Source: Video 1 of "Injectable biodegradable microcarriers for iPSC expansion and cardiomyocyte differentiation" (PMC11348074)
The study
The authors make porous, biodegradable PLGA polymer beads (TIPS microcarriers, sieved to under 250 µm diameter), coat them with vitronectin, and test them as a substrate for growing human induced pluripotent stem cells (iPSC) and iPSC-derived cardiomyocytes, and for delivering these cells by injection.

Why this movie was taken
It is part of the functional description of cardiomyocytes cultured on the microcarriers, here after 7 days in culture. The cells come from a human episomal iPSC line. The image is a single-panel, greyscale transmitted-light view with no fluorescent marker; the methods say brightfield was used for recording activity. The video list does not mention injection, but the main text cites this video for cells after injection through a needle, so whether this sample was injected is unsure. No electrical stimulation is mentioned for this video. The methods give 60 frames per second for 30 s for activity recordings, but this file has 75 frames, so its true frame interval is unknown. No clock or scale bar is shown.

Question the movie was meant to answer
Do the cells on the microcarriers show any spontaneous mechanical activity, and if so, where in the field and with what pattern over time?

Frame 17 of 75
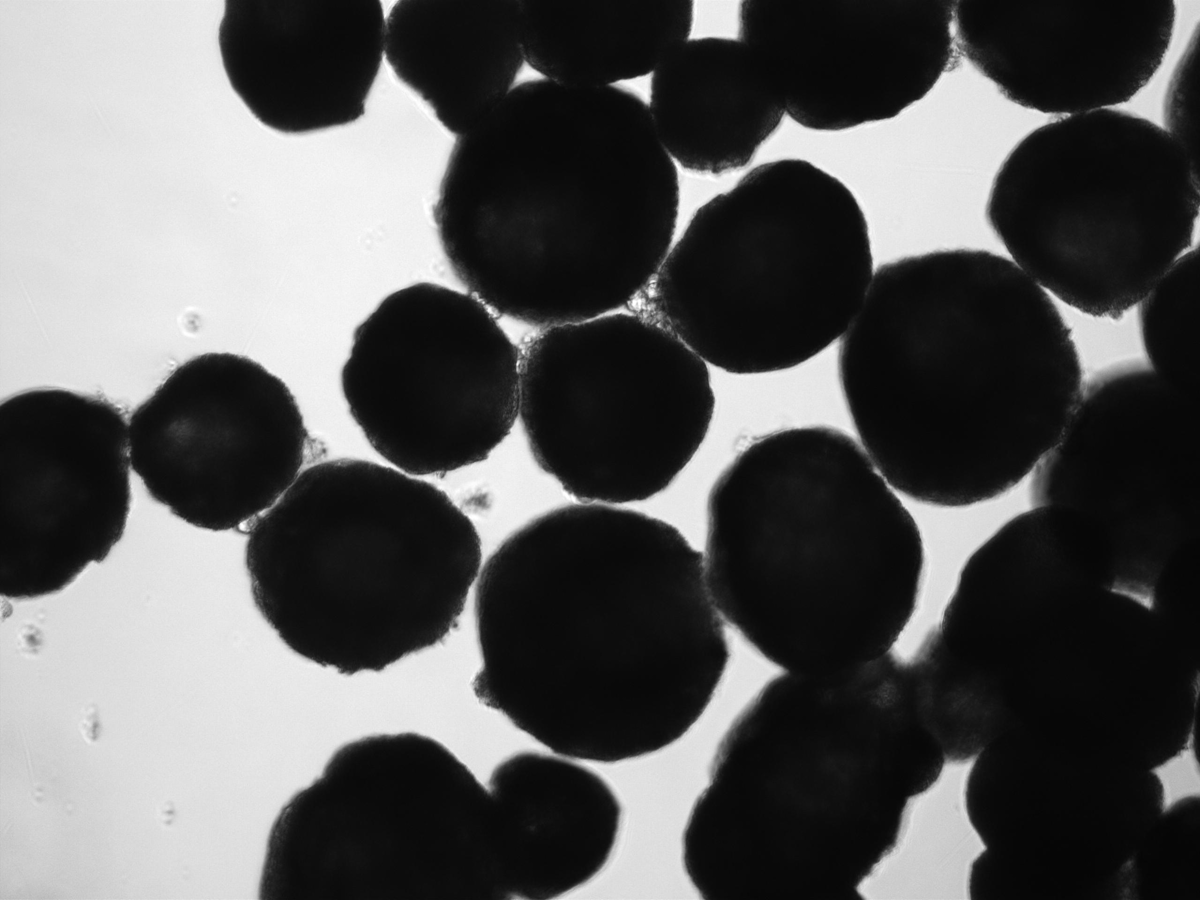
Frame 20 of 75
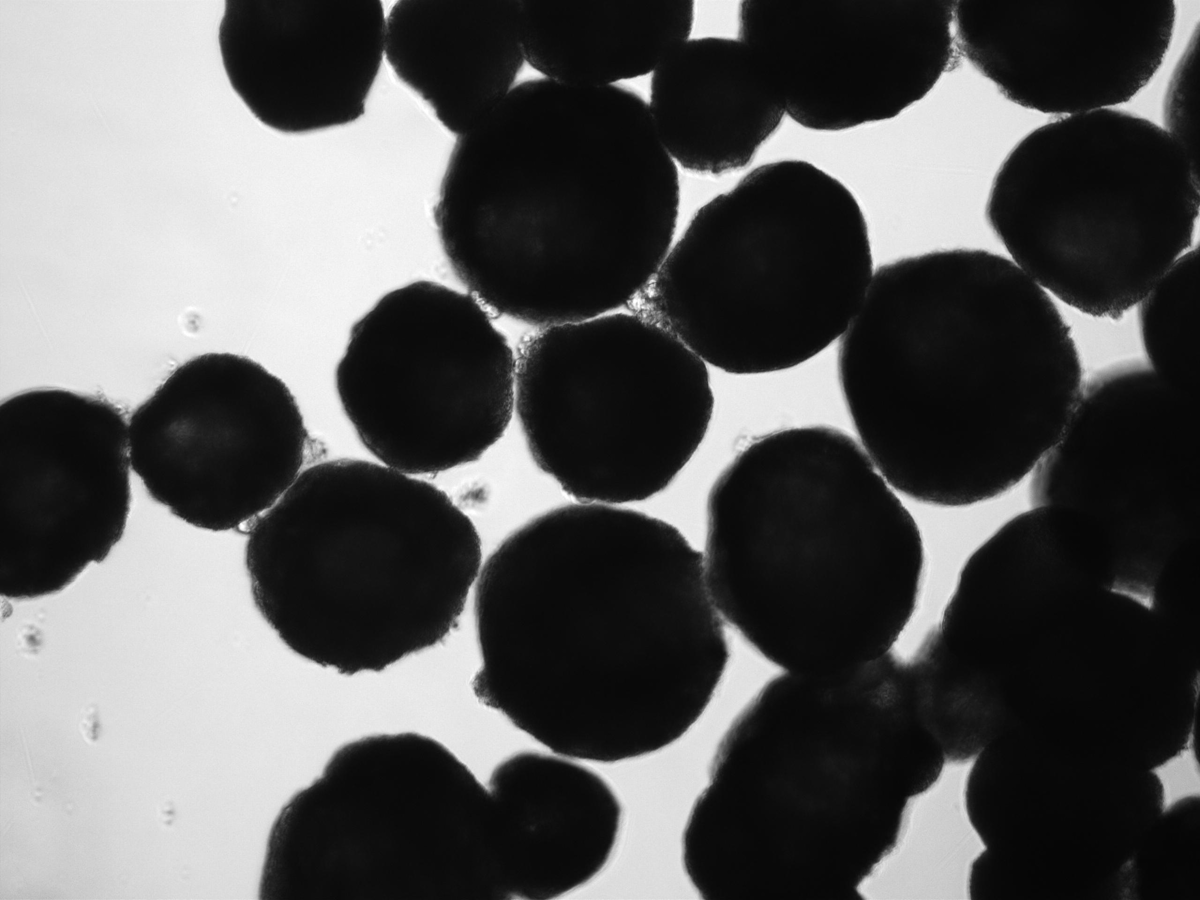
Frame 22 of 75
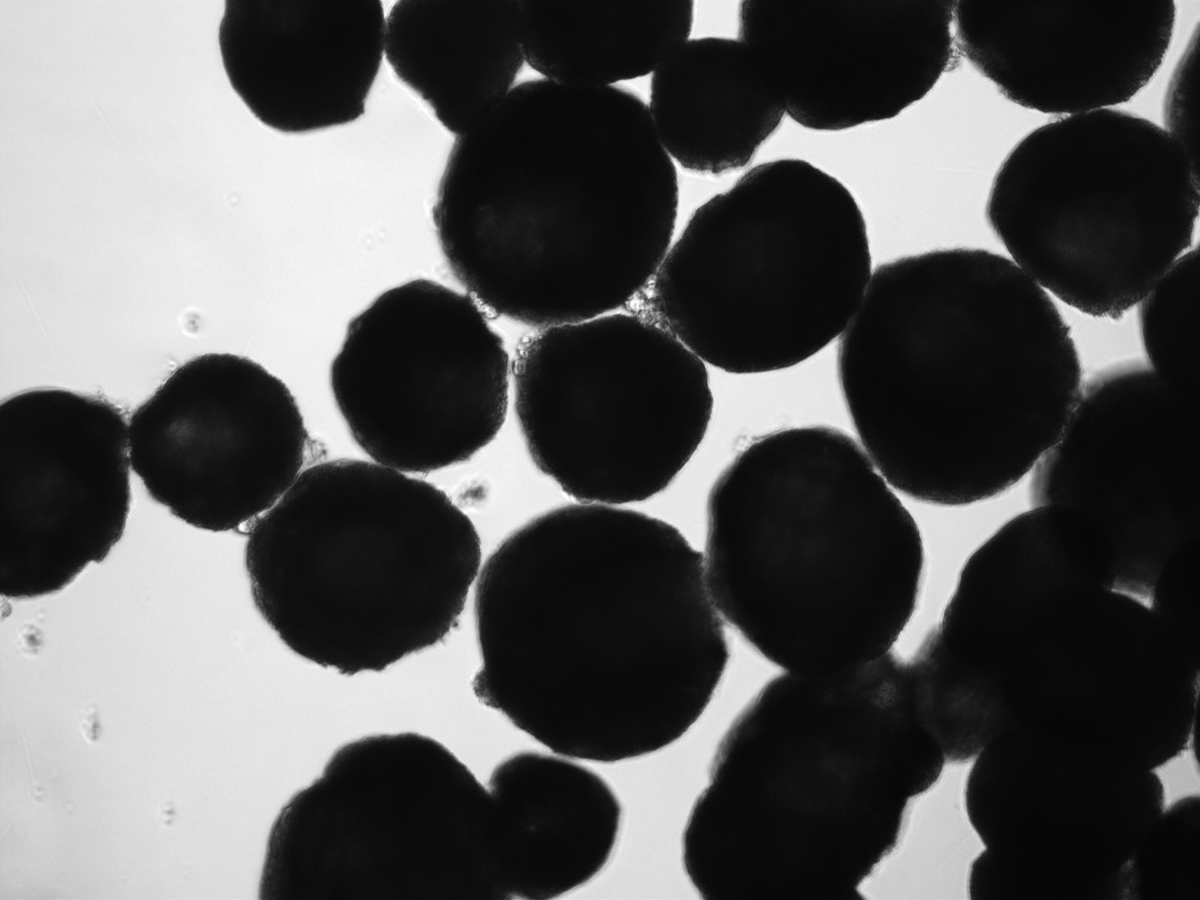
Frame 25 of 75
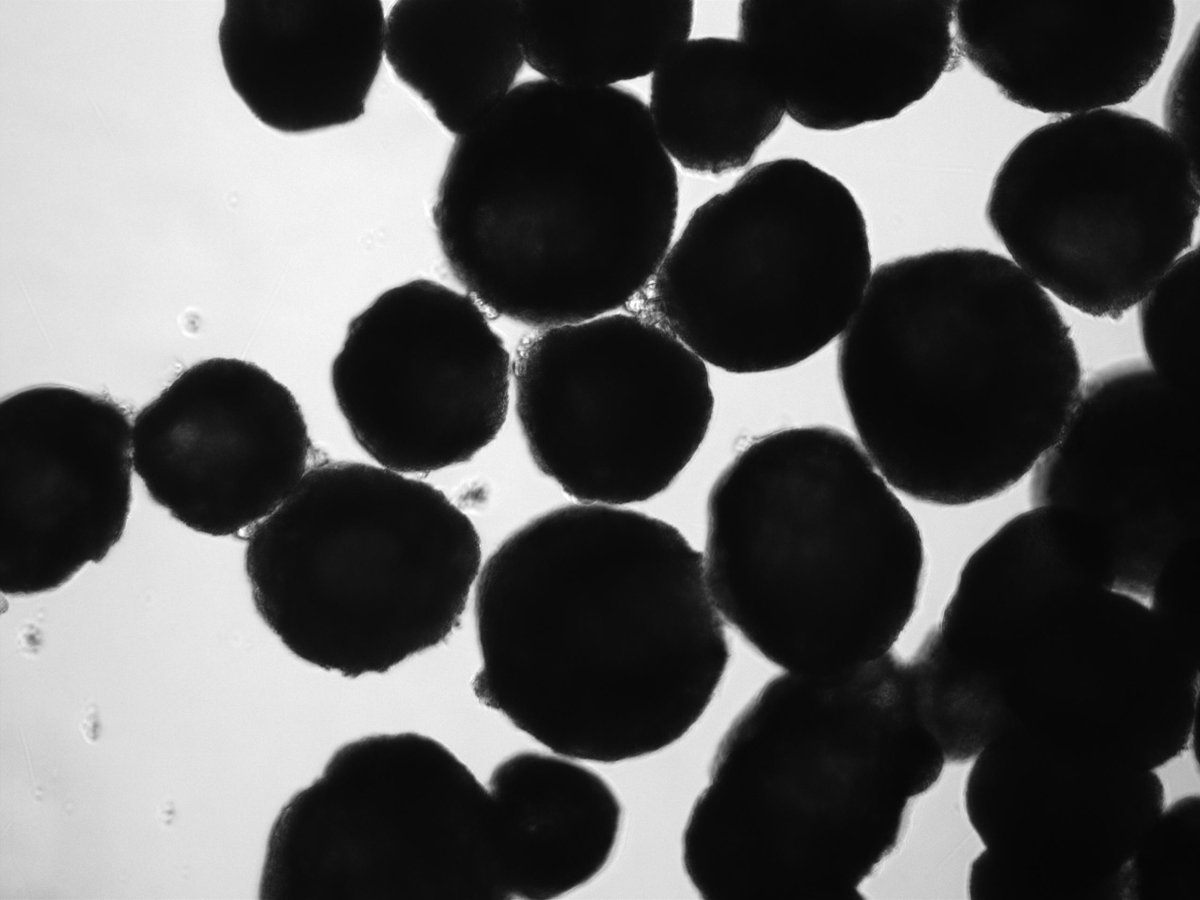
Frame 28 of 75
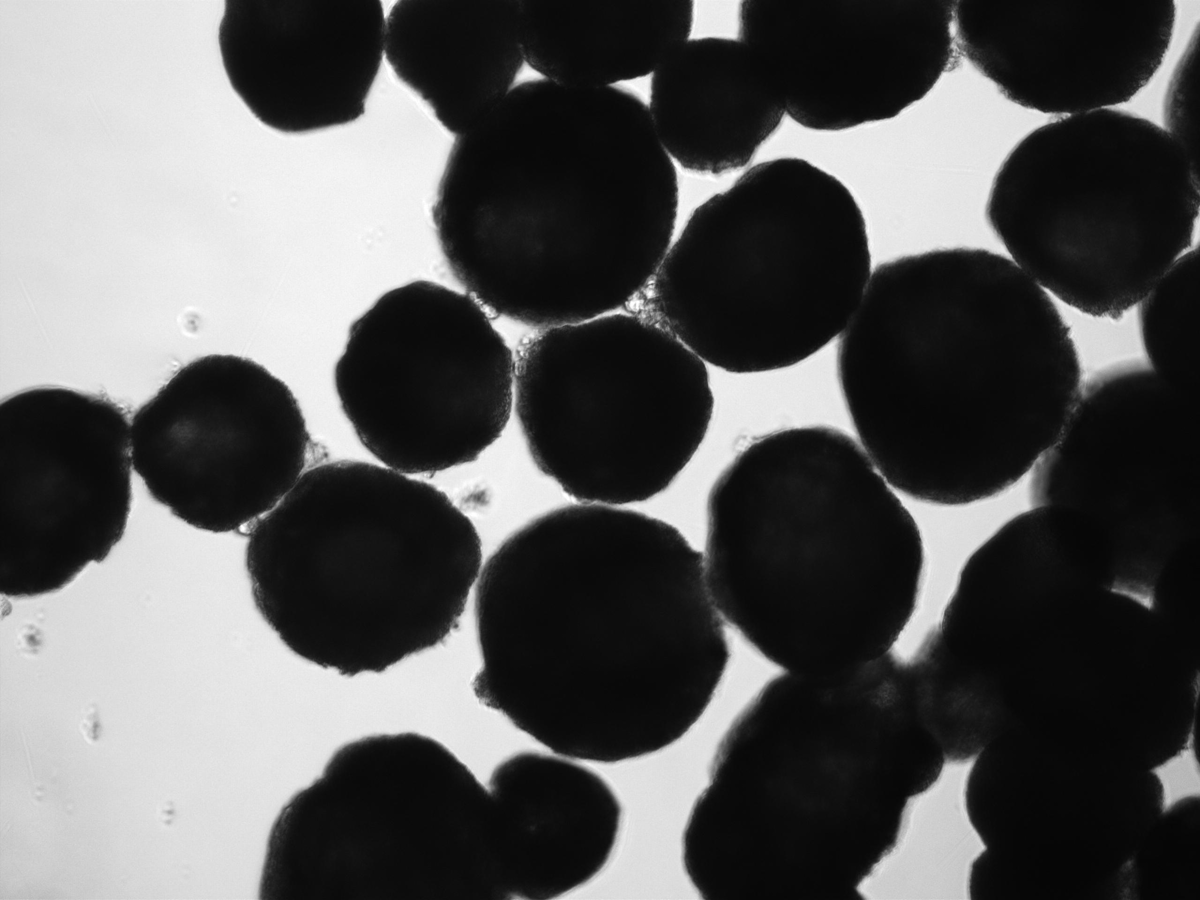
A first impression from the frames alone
The outward-pull site responds later, or not at all, the less time it has had to recover: a Wenckebach-like pattern. Seen: shared steps come near frames 17, 33, 51 and 64. The small carrier's outward pulls begin near 19, 40 and 66, with none clear after 51. Sorted by time since the site's previous outward onset, the responses form an order the notes did not draw out. At 24 frames of recovery (step 64) the delay is about 2-3 frames. At 14 frames (step 33) it is about 7. At 11 frames (step 51) there is no response. Step 17 (delay about 2) also fits if the frame 5-14 inward drift followed a pull at or before frame 1. Established: poorly coupled or incompletely recovered cardiac tissue conducts with longer delay and then blocks as the recovery interval shortens. Inference: the 'inconsistent coupling' could be ordered decremental conduction across a weak junction between carriers. Only three or four points support this, and an independent oscillator with a 21-26 frame period would give similar numbers.

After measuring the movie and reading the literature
Neighbouring heart-cell beads show partly separate rhythms
In one movie, a small bead coated with heart cells made three large pulls across four beats of its neighbours, and although the timings sort as the first reader said, an unconnected second rhythm would often give the same order, so heart-block-like conduction is not shown.

What cannot be tested comes first: there is no pacing, voltage or calcium signal for these carriers, the file ends just as the predicted beat at 75 begins, and only four beats can be scored. The mechanism is therefore untested.

What is seen is real. The central cluster contracts together from frames 16.2, 32.0, 49.5, 63.1 and 74.1. The small left-hand carrier makes large outward pulls after 3 of 4 scorable beats, starting at 18.2, 39.6 and 65.8, with amplitudes of 3.5-5.3 px in the attached debris against noise up to 0.1 px. Sorted by time since the last pull, 23.5 frames gives a delay of 2.7, 13.8 gives 7.6, and 9.9 gives no large pull. The first reader's order holds on three firm points; the fourth needs an inferred pull before frame 1.

I first took a reopening gap after beat 51 as a small prompt response. A passive fit to the previous beat predicts as much or more (-1.35 to -1.93 px against -1.41), so I withdraw that. A debris reversal of 0.6 px is only partly explained, and beat 51 remains undecided.

The order is nevertheless weak evidence for conduction. A site that keeps its own period must show longer delay after shorter recovery. Unlinked simulated oscillators gave the order in 36-98% of runs, and the order with one skipped beat in 20-79%, depending on period and variability. The three pulls are not significantly phase-locked to the cluster (p=0.26; p=0.09 with the doubtful fourth). Such small numbers cannot exclude locking.

Video 2 offers one comparison. Its second site has 7 events that drift through the main cycle (p=0.67; p=0.97 for the 5 isolated events), yet recoveries of 77, 50, 37 and 22 pair with delays of 20, 26, 33 and 53. The pattern can thus arise without visible locking. Caveats: 2 of 7 events coincide with main beats and may not belong to the second site, one interval is 97 frames instead of 70-76, and two events are faint. Video 3 is too short.

The best reading is two partly separate rhythms in this one field, with coupling absent, weak or intermittent. Recovery-dependent conduction stays possible at about 12%. In favour of some coupling, 2 of 3 large pulls begin 2-3 frames after a beat, and the left chain hints at locking (p=0.09).

The passages and figures examined do not report timing between carriers; Fig 5C shows cells spanning several carriers. Drift, intermittent entrainment and an unproven Wenckebach-like case are already described for hiPSC-CM grafts. What is new is only the setting. A full 30 s recording with pacing would decide it.

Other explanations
(1) Recovery-dependent (Wenckebach-like) conduction: about 12%, raised from my draft 5% because the beat-51 'response' is mostly passive. FOR: 3 of 3 firm points sort as claimed, the fourth weakly. AGAINST: high chance rate of that order; drift in Video 2; possible weak debris reversal at 53-54.
(2) Intermittent or 1:1 entrainment with variable strength: about 20%. FOR: 2 of 3 large pulls, 3 of 4 if the weak reversal counts, begin 2-3 frames after a step. AGAINST: 7.6-frame delay; p=0.26 or 0.09.
(3) Elastic recoil alone: about 5% for the large pulls. AGAINST: the step at 33 was followed by 7 frames without a pull, and pulls overshoot rest. It does account for the gap change after 51.
(4) Artefact: about 3% for frames 5-75; likely in frames 1-3.

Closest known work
Nearest: PMC12477673 (opened in passages): hiPSC-CM mini-tissues in rabbit heart show intermittent entrainment; unentrained pairs show drifting delay; one preparation showed a Wenckebach-like increase that failed its Rayleigh test. Same ambiguity; differs in host-graft setting and calcium/ECG. What is left as new: only that this is seen as motion between microcarriers in a dish, in 1 field with 4 scorable beats.
PMC7552607 (opened): paired chick heart fragments show partial and 1:n synchrony, with mechanical contribution. PMC8313529 (opened): spheroid pairs linked mechanically show irregular synchrony and temporary arrest. PMC3123623 (opened): fibroblast-bridged networks conduct with delay and lose and regain synchrony. PMC8178324: search listing only.

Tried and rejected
My own first claim that the 53-56 gap reopening refutes 'no response': withdrawn after the passive fit. That fit uses 7 frames and a linear drift, so it is rough. Sorting delay by recovery as evidence for conduction: rejected. Pull before frame 1 as a fourth point: weak. Left chain as a Wenckebach case: onsets near 22, 41, 57, none clear after the beat at 63 by the end; 3 of 4 beats answered, delays about 6, 9, 7; too few. Automatic onset finding on debris in 50-57 failed. Video 2/3 tracker crashed once, rerun. Physical time unknown.

